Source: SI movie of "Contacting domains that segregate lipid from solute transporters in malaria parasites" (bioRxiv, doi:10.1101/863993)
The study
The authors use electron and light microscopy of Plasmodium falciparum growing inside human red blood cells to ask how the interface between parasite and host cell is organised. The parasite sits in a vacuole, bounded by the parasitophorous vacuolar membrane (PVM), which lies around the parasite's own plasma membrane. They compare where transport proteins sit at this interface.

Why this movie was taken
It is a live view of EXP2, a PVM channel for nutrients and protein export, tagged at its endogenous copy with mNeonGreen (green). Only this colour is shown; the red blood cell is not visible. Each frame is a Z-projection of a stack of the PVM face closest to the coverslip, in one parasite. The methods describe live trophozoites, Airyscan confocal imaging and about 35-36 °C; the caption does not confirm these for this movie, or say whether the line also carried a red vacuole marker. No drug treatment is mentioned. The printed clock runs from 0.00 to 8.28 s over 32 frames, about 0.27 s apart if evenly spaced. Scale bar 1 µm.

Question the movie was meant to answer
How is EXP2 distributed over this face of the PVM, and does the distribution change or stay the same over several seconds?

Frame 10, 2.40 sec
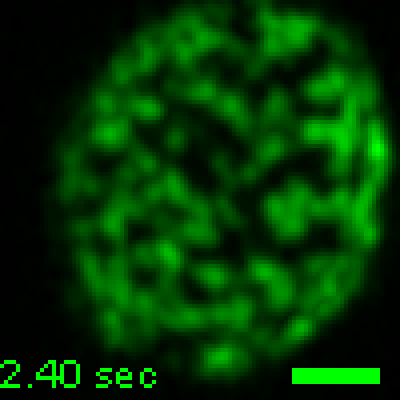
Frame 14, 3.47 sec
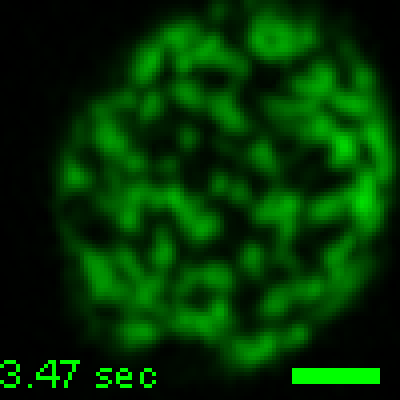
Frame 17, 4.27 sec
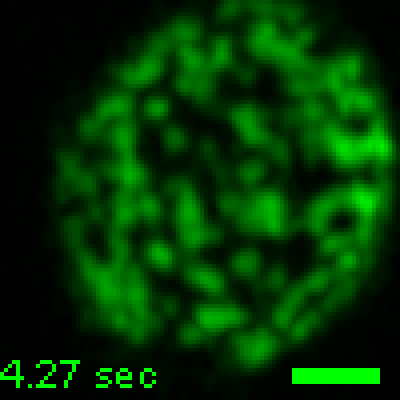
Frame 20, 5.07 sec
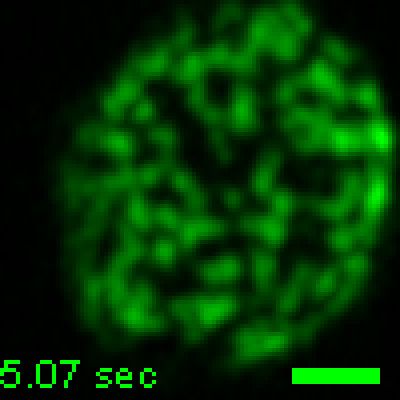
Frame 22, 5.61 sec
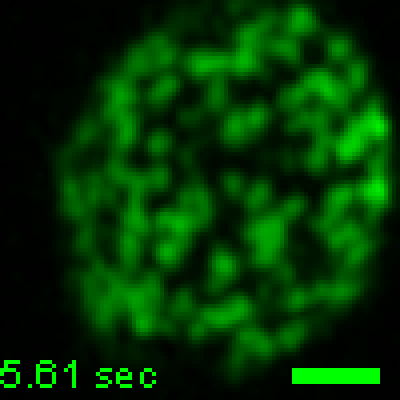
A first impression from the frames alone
An EXP2-rich domain and its neighbouring EXP2-poor zone persist as a moving pair. Frames: the domain gathers by 2.14 s and can be followed to 8.28 s. It wanders about 0.4 µm, loosens into branches around 5.07 and 7.74 s and draws together again. A large EXP2-poor zone can be followed beside it from about 1.87 s. As the domain moves, the zone extends into the space it leaves, and from about 6.9 s both lie along the same diagonal. The overall arrangement loses its correlation by about 7 s, so this pair outlives most of the pattern. Inference: the domain may be a pocket of vacuole fluid trapped between the two membranes, and the zone a membrane contact. Fluid squeezed from one place would have to go somewhere close by, which would couple the two. This would be a moving entity, not a fixed site that favours EXP2.

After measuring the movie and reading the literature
A channel-rich patch drifts on malaria's vacuole
In one malaria parasite, one of nine EXP2-rich patches that were followed stayed recognisable for about eight seconds while drifting almost half a micrometre, and much of the membrane it left turned EXP2-poor; whether trapped fluid links the patch to its EXP2-poor neighbour is untested.

What cannot be settled comes first. The proposed mechanism, a fluid pocket coupled to a neighbouring membrane contact, needs a lumen marker, a contact marker or membrane spacing; this one-colour movie has none. The coupling tests that could be run came out against it: area changes are not anticorrelated, and displacements are no more linked than in random movies. Separation and direction vary widely, so the two are not a rigid pair. A weak opposition in brightness is not significant in the stated frames. These tests had limited power.

The vacuole around a blood-stage malaria parasite has regions with a wider lumen, where the channel EXP2 sits, and regions where the membranes nearly touch, where it is absent. In this one parasite I followed nine bright tracks. One, the reader's domain, stands out. Drift and bleaching do not explain it. It can be followed from the first frame, so it does not arise at frame 9, and its centre moves 0.44 µm between frames 9 and 26. Its local picture, moved with it, still correlates at about 0.6 after 24 frames; at fixed places correlation is lost. Splicing the movie to rotated or mirrored copies gave at most 0.57 across the cut in 35 trials, against 0.63-0.71, and the other eight tracks gave 0.17-0.51. Only 2 of 150 random movies with the same spectrum matched it.

Its staying bright, by contrast, proves little: random movies do so as well and the best splice virtually ties it. The evidence for identity is shape, and the domain was chosen by eye.

The dark zone is less of an object. Loosely thresholded, it merges with the general dark network; its core grows late. The claim that darkness enters space the domain leaves is supported: 46-49% of vacated pixels are EXP2-poor eight frames later, against at most 32% in the other tracks and in 0 of 150 random movies. But it comes mainly from starts in frames 17-22, so it is essentially one episode, and only 24% of newly dark zone pixels came from the domain.

The preprint calls the EXP2 pattern dynamic and cites this movie; its published version, the nearest paper I opened, adds exocytosis or cytoskeletal motion as possible causes. All seven figures are static. What remains new is one domain's measured persistence and wake. Best reading: one gradually remodelled EXP2-rich region, cause unknown. Two-colour movies of several cells would decide.

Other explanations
1. Extreme member of a fluctuating texture, joined up by the tracker. For: brightness and pair scores within null, splice near-tie. Against: patch correlation 2/150, wake 0/150, splices and eight other tracks lower. The random movies do not keep real blob shapes, are periodic and too correlated at long lag, so this stays at about 20%.
2. Fluid pocket displaced between membranes, coupling domain and zone. For: static lumen association in the source; the wake; weak intensity opposition. Against: no area compensation, no linked displacement; late on both tend to be large together. About 10%.
3. Fixed EXP2-favouring site: fixed-site correlation is lost and the centre moves. Below 3%. A static bright flank exists elsewhere and wins all four time-shuffled searches.
4. Drift, rotation or focus: drift 0.3 px or less, flank stays. Local height or tilt changes within the Z-projection are untestable here. About 5%.

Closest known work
Nearest: PMC7393353 (opened, passages), published version of the source. Same: dynamic EXP2 domains, this kind of movie cited as Supplementary Movie 1, and cytoskeletal rearrangement or exocytosis and solute export modifying the lumen proposed. Left as new: one domain followed quantitatively, its shape persistence against controls, and its EXP2-poor wake; none is in the passages read. Its supplementary movies and peer review file were not available to open.
PMC13042079 (opened in part): targeting of PfNCR1 to narrow contacts; parts read contain no EXP2 domain dynamics.
PMC10656516 (opened, passages): microlumens in adhered synthetic vesicles fuse or collapse, passing content to neighbours; physical analogue of the fluid idea only.
PMC4518229 (not opened, abstract only): motile vacuole tubules carrying PTEX proteins in P. berghei; different structure.

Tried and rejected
Time shuffling: the bright search jumps to the static flank, a poor null. Brightness and pair scores: not distinguishing. Phase-randomised null: periodic, long-lag correlation 0.41 against 0.09 observed at lag 26; hence the splice control. Positive control: implanted moving domains clearly found at amplitude 1.6, mostly marginal at 1.2, not at 0.8; implanted linked motion was found only in some runs, so the negative coupling result is weak. No positive control for area compensation was run. Area anticorrelation absent. Start at frame 9 rejected. Of newly EXP2-poor zone pixels, 24% (lag 8) came from the domain and 31% from any bright area, so most zone growth is not taken directly from the domain. Several statistics were tried without multiplicity correction.

